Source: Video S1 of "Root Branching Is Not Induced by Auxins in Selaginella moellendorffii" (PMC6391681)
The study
The authors grow shoot explants in Petri dishes and test whether auxins, auxin transport inhibitors and a cytokinin affect the formation of rhizophores (root-bearing organs that form on the stem) and the branching of roots.

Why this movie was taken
It documents the growth of an explant without hormone treatment, as a reference for the experiments. A shoot apical segment presenting two branches was transferred to half-strength Murashige and Skoog agar (1/2MS); growth conditions given are 24°C, 16 h light and 8 h dark. Filming starts about 8 days after transfer. Single panel, ordinary colour images, no fluorescent marker: colours are those of the plant. The printed clock runs from 01:00:00 to 269:00:00, read as hours:minutes:seconds; 269 frames, so about one per hour. That clock zero is day 8 is likely but not stated. No scale bar in the frames; the paper gives explants as about 1 cm.

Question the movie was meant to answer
How do rhizophores and roots of an untreated explant develop over time, where and when?

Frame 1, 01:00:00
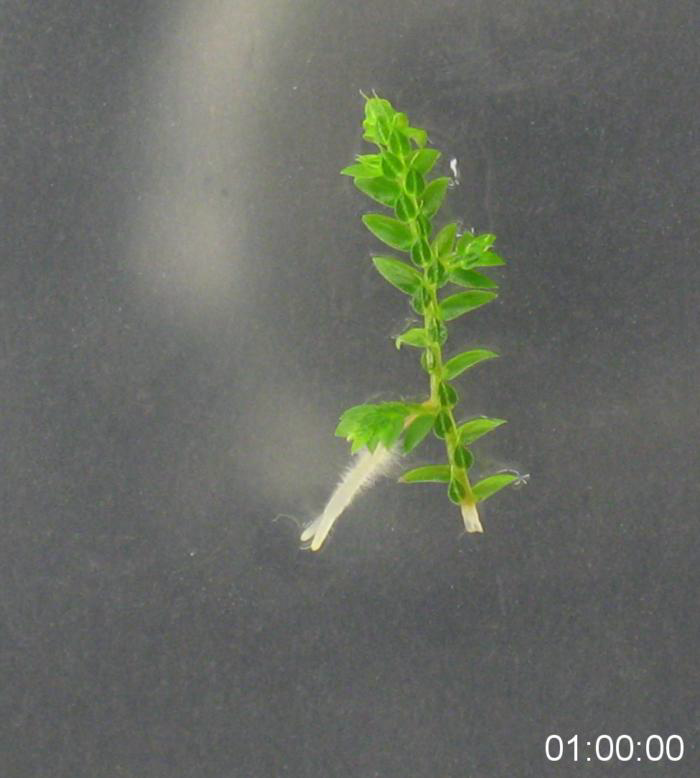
The explant is a leafy shoot tip of *Selaginella*, with small leaves along the visible face of its stem and larger leaves spreading sideways. The shoot apex grows by unequal forking, leaving a main axis and weaker side branches. From other work, angle meristems sit at each fork, and the ventral one usually makes a rhizophore, which grows out and gives rise to roots at its tip. Roots then branch by splitting their own apex in two, unlike the lateral roots of *Arabidopsis*, which start inside older tissue. This untreated explant sets the reference for when and where these steps occur before auxin, its transport or cytokinin is altered.

The explant is alive and already rooting: its leaves are green, and only the cut stem base is bleached. At the oldest fork, a pale organ emerges from beneath the short side branch, its origin hidden by leaves. It bears dense root hairs, which enlarge the absorbing surface and mark it as root rather than bare rhizophore, and its tip has split into two short, smooth prongs, so one apical division has probably just finished. The younger forks higher up show no emerged rhizophore, suggesting that rooting proceeds from the oldest fork toward the apex.

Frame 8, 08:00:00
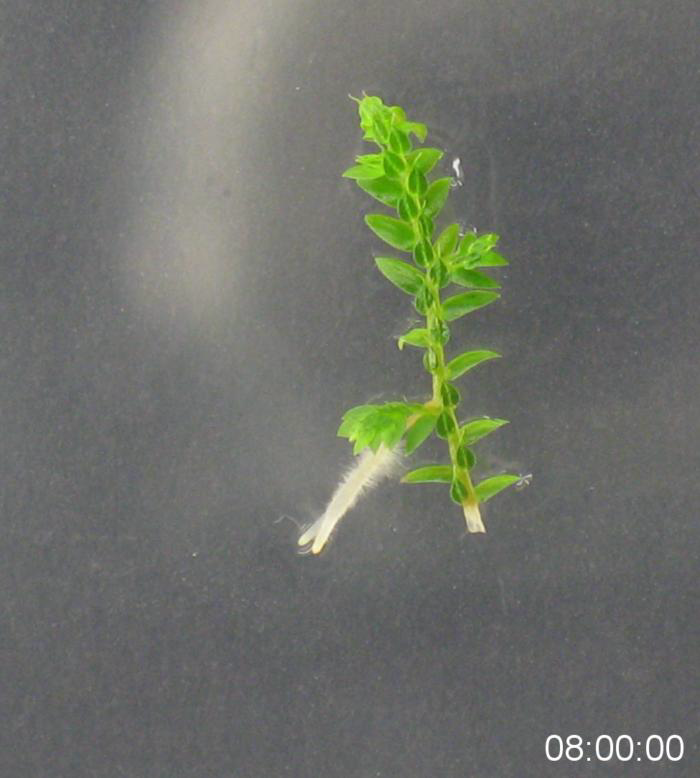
The two daughter roots are now growing as separate axes, and they are probably unequal from the start. The outer one, farther from the cut stem, gains about 0.15 mm in seven hours if the explant is 1 cm long, roughly 0.02 mm per hour. Its sister, which reaches slightly farther, gains only about half as much, and their tips stand a little farther apart. The undivided root behind them hardly changes. This supports the earlier reading of a completed apical split: each prong probably has its own meristem, with new cells elongating just behind it. The prongs remain smooth while the older root is hairy, as expected if epidermal cells make hairs only after they stop elongating.

The shoot apex tilts slightly toward the rooted side, perhaps because young stem tissue is growing unevenly, though a passive shift is possible for so small a movement. No rhizophore has emerged at the younger forks, and no second root division is visible, so rooting is still confined to the oldest fork.

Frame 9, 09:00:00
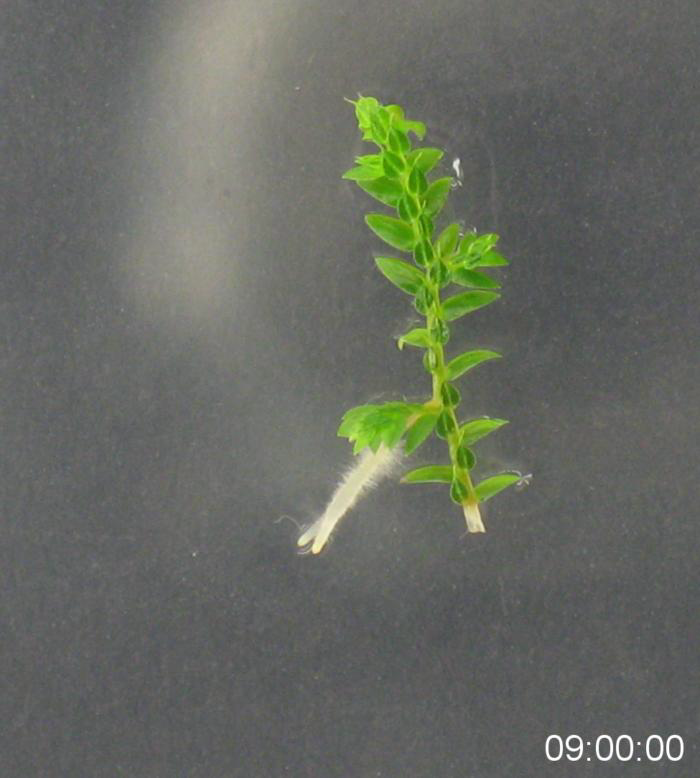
The shoot apex keeps bending toward the rooted side, while the rest of the explant stays still. The youngest cluster of leaves swings mainly sideways, by about 0.07-0.08 mm at its outer edge if the explant is about 1 cm long, and turns slightly as it goes, its leading edge dipping and its opposite edge lifting. The movement fades down the young stem, and the mature leaves and stem just below hold their positions, which makes the passive shift of the whole shoot considered earlier less likely. The bend is probably in the young stem below the apex, where cells on one flank may be elongating faster than those on the other. A local turgor change or the tip slipping on the agar could also produce so small a step.

The two daughter roots show no clear advance in this one hour, as expected when the faster one grows only about 0.02 mm per hour. No new rhizophore emerges and neither root tip divides again.

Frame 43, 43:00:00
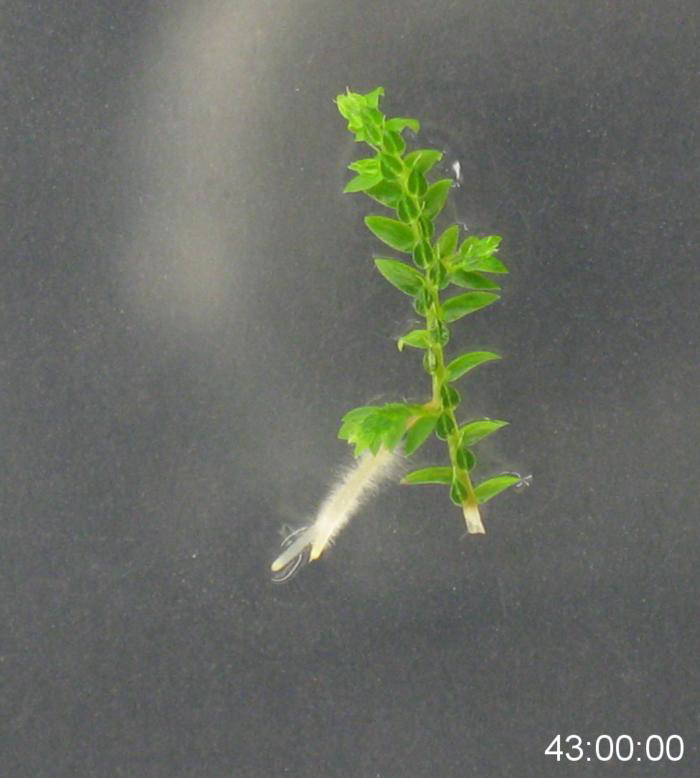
The two daughter roots are now growing very unequally. The outer one, farther from the cut stem, advances steadily and somewhat faster after about 26 h, gaining roughly 0.8 mm over the interval if the explant is 1 cm long. Its sister gains only about 0.1-0.2 mm and slows almost to a stop. Because the parent root keeps its length and the fork stays put, the outer root's new length probably comes from division and cell elongation near its own tip. The slower root may have a less active meristem, or it may be growing down into the agar and look foreshortened.

Root hairs lengthen and thicken along the parent root up to the fork, while the advancing tip stays smooth, supporting the idea that hairs form after elongation.

The shoot apex goes on bending toward the rooted side until about 20 h, swinging its outermost leaves by about 0.3 mm while the older stem holds still. The bend is not reversed. Such a smooth movement over many hours fits uneven growth of the young stem better than a sudden slip on the agar. After that, sideways movement nearly stops and the young leaves open upward and outward. No new rhizophore or root fork is visible.

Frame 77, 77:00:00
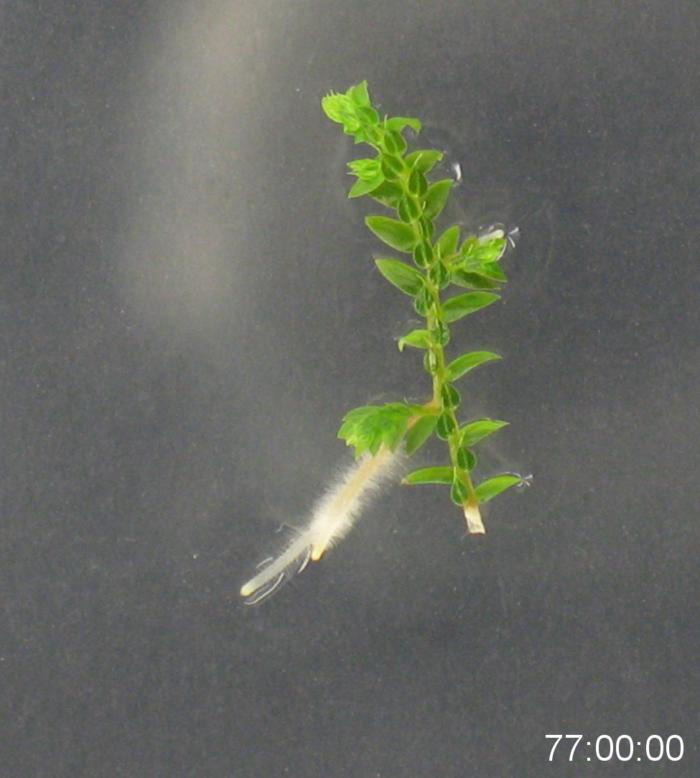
A second rooting organ emerges at the next fork up the stem. From about 50 h a pale spot shows behind the leaves of that fork's side branch, on the flank facing the shoot apex, and by 77 h it is a pale, blunt body projecting past them. Bright water edges form around it, but water alone would not explain a solid body that keeps enlarging. It probably began earlier as a rhizophore hidden beneath the branch; whether its tip is already a root cannot be told. Its position supports rooting from the oldest fork toward the apex, since the youngest fork still shows none.

At the oldest fork, the outer daughter root grows steadily, gaining about 0.9 mm if the explant is 1 cm long. Fine hairs now line its older part while the tip stays smooth, so hair formation follows elongation. Its sister shows no clear advance: it has stalled or is growing into the agar. The main shoot apex moves outward toward the rooted side as its young leaves expand.

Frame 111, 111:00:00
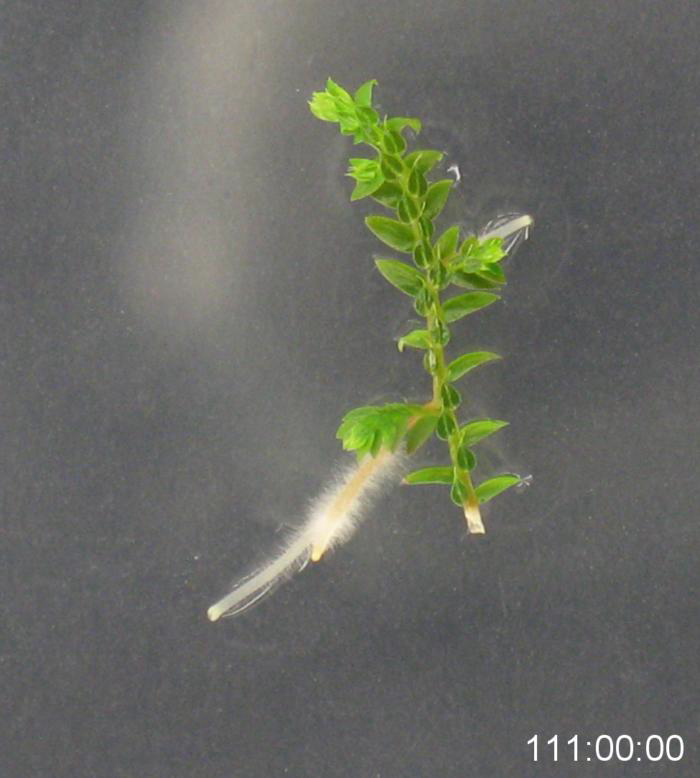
The organ at the second fork is now clearly elongating, confirming the earlier reading of an emerging rooting organ. It gains about 0.7 mm at a nearly steady 0.02 mm per hour if the explant is 1 cm long, while the side branch above it barely lengthens. Its shaft and blunt tip still look smooth. The bright strands beside it run along the shaft and move on with its tip, so they are probably edges of the water film it pushes through rather than hairs. Whether this is still rhizophore or already root therefore stays open.

The outer root at the oldest fork keeps advancing at about 0.025 mm per hour, with hairs extending along its older part, so the new organ's growth does not visibly slow it. Its tip broadens and becomes blunt but shows no open cleft; a widening meristem preparing to divide is possible. The sister root still makes no visible progress.

The shoot apex continues outward as its young leaves spread, so shoot and roots grow together. The youngest fork still shows no rhizophore.

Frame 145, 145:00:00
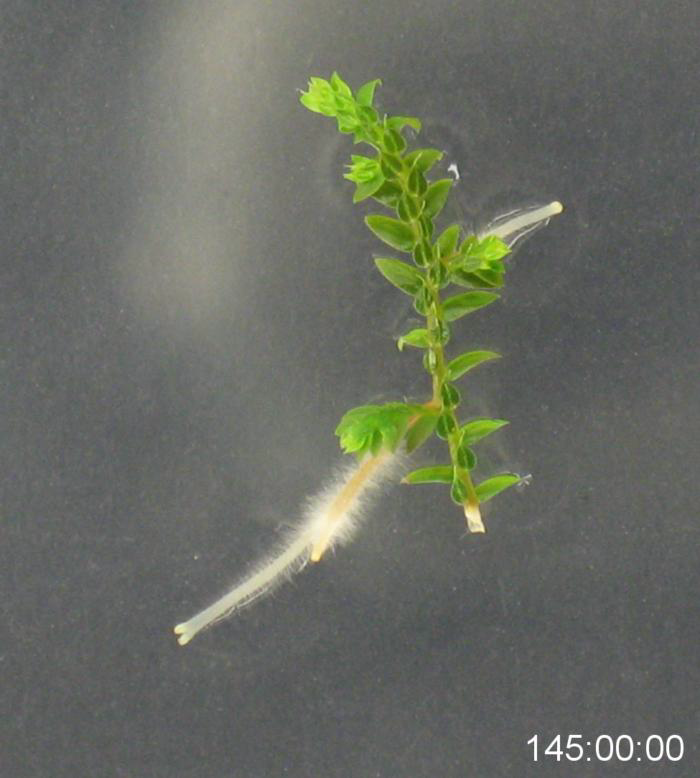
The outer root at the oldest fork has now branched by dividing its own apex, the second round of forking on this axis. Its broad, blunt tip opens a cleft at about 131 h, which then deepens to separate two short, smooth, nearly equal prongs. No branch breaks through the older, hairy part, so this is apical dichotomy. The meristem probably reorganised into two growth centres many hours earlier, while the tip was broad but uncleft; in Selaginella roots the early branching is hidden inside the parent tip (PMC8521068). The axis gains about 0.8 mm if the explant is 1 cm long, so elongation does not visibly pause for division.

The sister root neither advances nor forks, so branching is not synchronised between daughters and probably depends on each meristem's own activity.

The organ at the second fork gains about 0.7 mm and its dense, pale tip remains undivided, consistent with its later emergence. Shoot growth continues modestly at the apex, and the youngest fork still shows no rhizophore.

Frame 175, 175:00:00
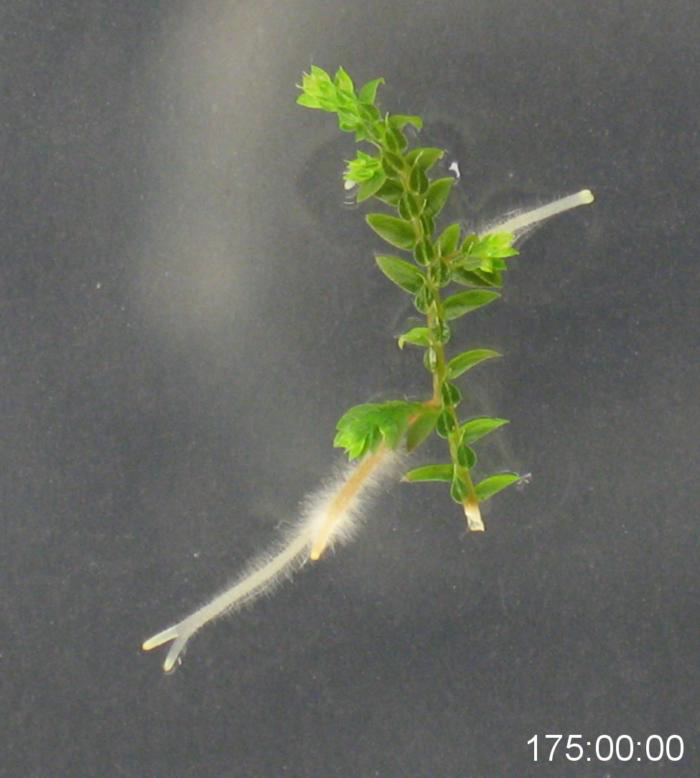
The two newest root tips are now growing out as separate axes. Unlike the unequal first pair, both stay active: they gain about 0.8 and 0.7 mm if the explant is 1 cm long and diverge into a clear Y. The parent root behind the new fork barely lengthens, so each prong probably has its own working meristem and elongation zone. Hairs thicken on the parent root while the prongs remain smooth. The first-fork sister root still does not advance, so a dichotomy can yield either equal or very unequal daughters.

A third rooting organ is emerging at the youngest fork, where a small pale body appears beneath the side branch from about 158 h and keeps enlarging to 175 h, which water alone would not do. A rhizophore would fit the base-to-apex order, roughly 110 h after the second fork's.

The organ at the second fork gains about 0.7 mm. Fine hairs now stand off its older part, so it has become a root, since in Selaginella root hairs are absent from rhizophores (PMC8521068). Its tip has broadened and flattened but shows no open cleft. The shoot apex opens young leaves and advances only slightly.

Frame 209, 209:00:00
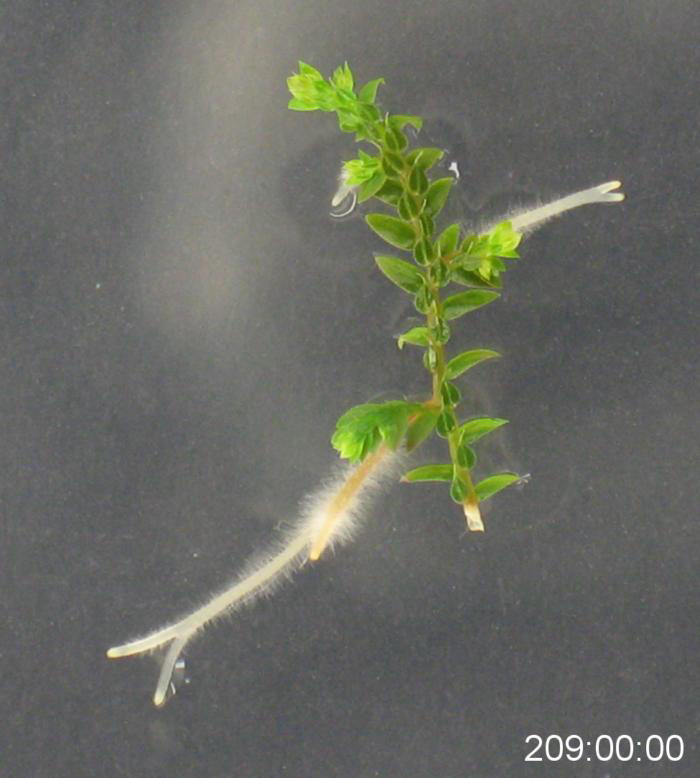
The root at the second fork has now made its first dichotomy, repeating what the oldest root did earlier. Its broad tip opens a cleft at about 177 h and by 209 h carries two smooth, nearly equal prongs, both growing at about 0.02 mm per hour if the explant is 1 cm long. The split comes roughly 127 h after the organ first showed past the leaves. Its single apex probably reorganised into two growth centres some hours before the cleft, when the tip widened.

The pale body at the youngest fork extends about 0.5 mm, so it is a real third rooting organ. Dense hairs appear around its base from about 190 h, so it already bears a root, though leaves hide any short rhizophore behind it. The base-to-apex order holds.

On the oldest system, both newest daughters gain about 0.8 mm without dividing again, and hairs line the outer one behind its tip while the other stays smooth. The arrested sister root stays still. The shoot apex, which moves only about 0.2-0.3 mm, now shows two leafy tips, the outer one larger, so the shoot itself has forked unequally.

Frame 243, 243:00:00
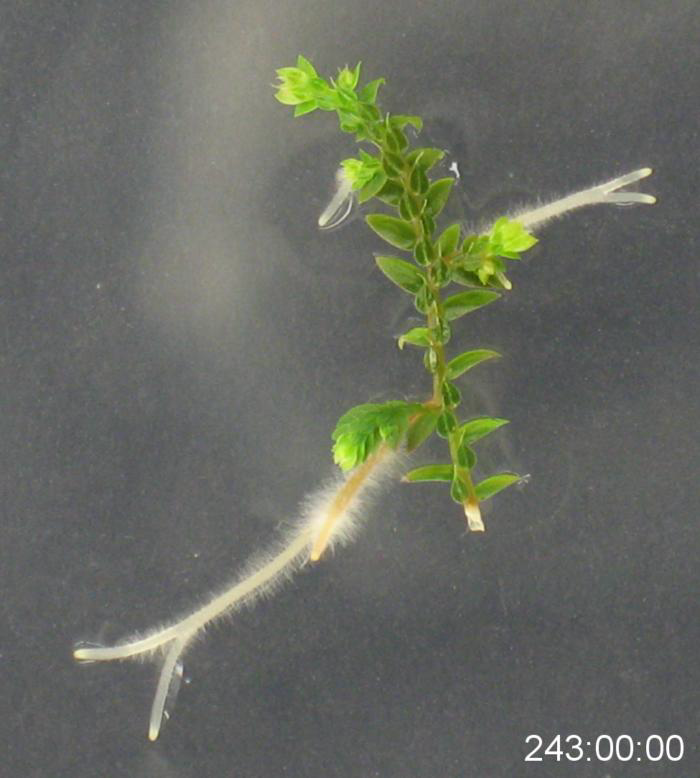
A fourth rooting organ emerges, this time on the side branch of the second fork rather than on the main axis. A pale spot shows beneath its smaller leaf cluster at about 213 h and becomes a smooth, blunt body projecting roughly 0.3-0.4 mm by 243 h, if the explant is 1 cm long. The branch carries two leafy tips, so the organ probably comes from an angle meristem at its own, younger fork. A second organ from the parent fork is also possible, because leaves hide its origin. Rooting thus probably follows the maturity of each fork, not only main-stem order.

The two daughters of the second-fork root each gain about 0.7 mm and spread into a Y, so both meristems are active; hairs thicken on the parent root. The youngest-fork organ gains about 0.6 mm, undivided. The active tips of the oldest system gain about 0.8 mm without forking again, while the arrested sister stays still. The shoot apex advances about 0.3 mm.

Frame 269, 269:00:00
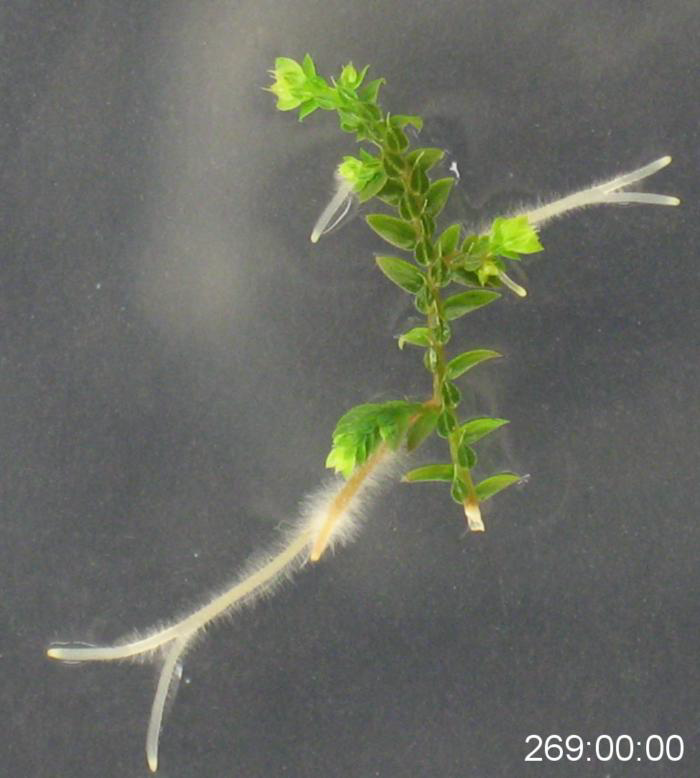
The fourth rooting organ, on the second fork's side branch, is now clearly elongating: it gains about 0.3-0.4 mm if the explant is 1 cm long, as a smooth, blunt shaft. Its steady lengthening rules out a mere droplet, although leaves still hide whether it arose at the branch's own fork. With no hairs visible, it may still be a rhizophore.

All four established daughter tips advance about 0.5-0.6 mm, so both Y-shaped systems keep two working meristems. In the oldest pair one daughter is clearly hairy and the other nearly hairless though they grow equally fast; different contact with air, water or agar could explain this. None divides again: the oldest pair has grown for about 138 h since its cleft, so dichotomy is intermittent while elongation continues. The youngest-fork root gains about 0.4 mm and is also undivided, roughly 110 h after it appeared; the second-fork organ took about 127 h to cleave. The arrested sister remains still and has turned yellow-brown, approaching the old axis behind it while active tips stay pale, making lasting arrest likelier than hidden growth into the agar.

The shoot apex advances slightly and opens leaves. Without added hormone, the explant thus roots broadly from older to younger forks, with each root branching on its own schedule.

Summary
The explant keeps its shoot apex growing while rooting organs emerge beside its shoot forks and branch by splitting their own tips. From other work, ventral angle meristems at such forks produce rhizophores, which form roots. At 1 h the oldest fork already bears a hairy root with two short prongs. One prong stalls by about 43 h. The other elongates at about 0.025 mm per hour, if the explant is 1 cm long, and splits at about 131 h into two active daughters. A second organ shows at the next fork from about 50 h, is clearly hairy by about 170 h and splits at about 177 h. A third appears at the youngest original fork from about 158 h and is hairy at its base by about 200 h. A fourth appears on the second fork's side branch from about 213 h and stays smooth. Both remain undivided at 269 h. Growth is concentrated near the tips, and hairs mostly spread along the older root behind them. Meanwhile the shoot apex opens new leaves and itself forks, its two tips clearly separate by 209 h.

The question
The movie answers this partly. It shows that an untreated explant roots beside its shoot forks, roughly from oldest to youngest, and that its roots branch by apical dichotomy. The 77, 175, 243 and 269 h frames show the emergence order; the 131-145 h and 177-209 h intervals show tips cleaving and then separating, without a lateral root breaking through older tissue. Hairs show when the second and third organs have become roots, but leaves hide the angle meristems, so rhizophore origin and the exact rhizophore-to-root boundary remain unclear. The first rooting organ formed before filming, clock zero at day 8 is unconfirmed, and one explant cannot give typical timing.

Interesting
1. One daughter of the oldest dichotomy arrests and turns yellow-brown while its sister grows (43-269 h), although the arrested one reached slightly farther at the start. The arrest is fairly certain, the cause unknown: meristem loss, damage or competition are all possible. Division labelling would test for a lost meristem, and removing the active sister would test competition.

2. The oldest active axis waits at least 130 h between dichotomies, and its daughters then grow about 138 h without another. The second organ takes about 127 h from appearance to split. In both axes the tip widens well before it cleaves. Tips may need to reach some age or size before dividing. I am unsure, with so few events; many explants grown at different temperatures could separate elapsed time from length grown.

3. Roots of the oldest fork grow toward the cut base, whereas the second fork's root grows outward and apexward. Initial organ orientation may outweigh gravity here. This is speculative, because plate orientation is unknown; rotating vertical plates and tracking the tips would test it.

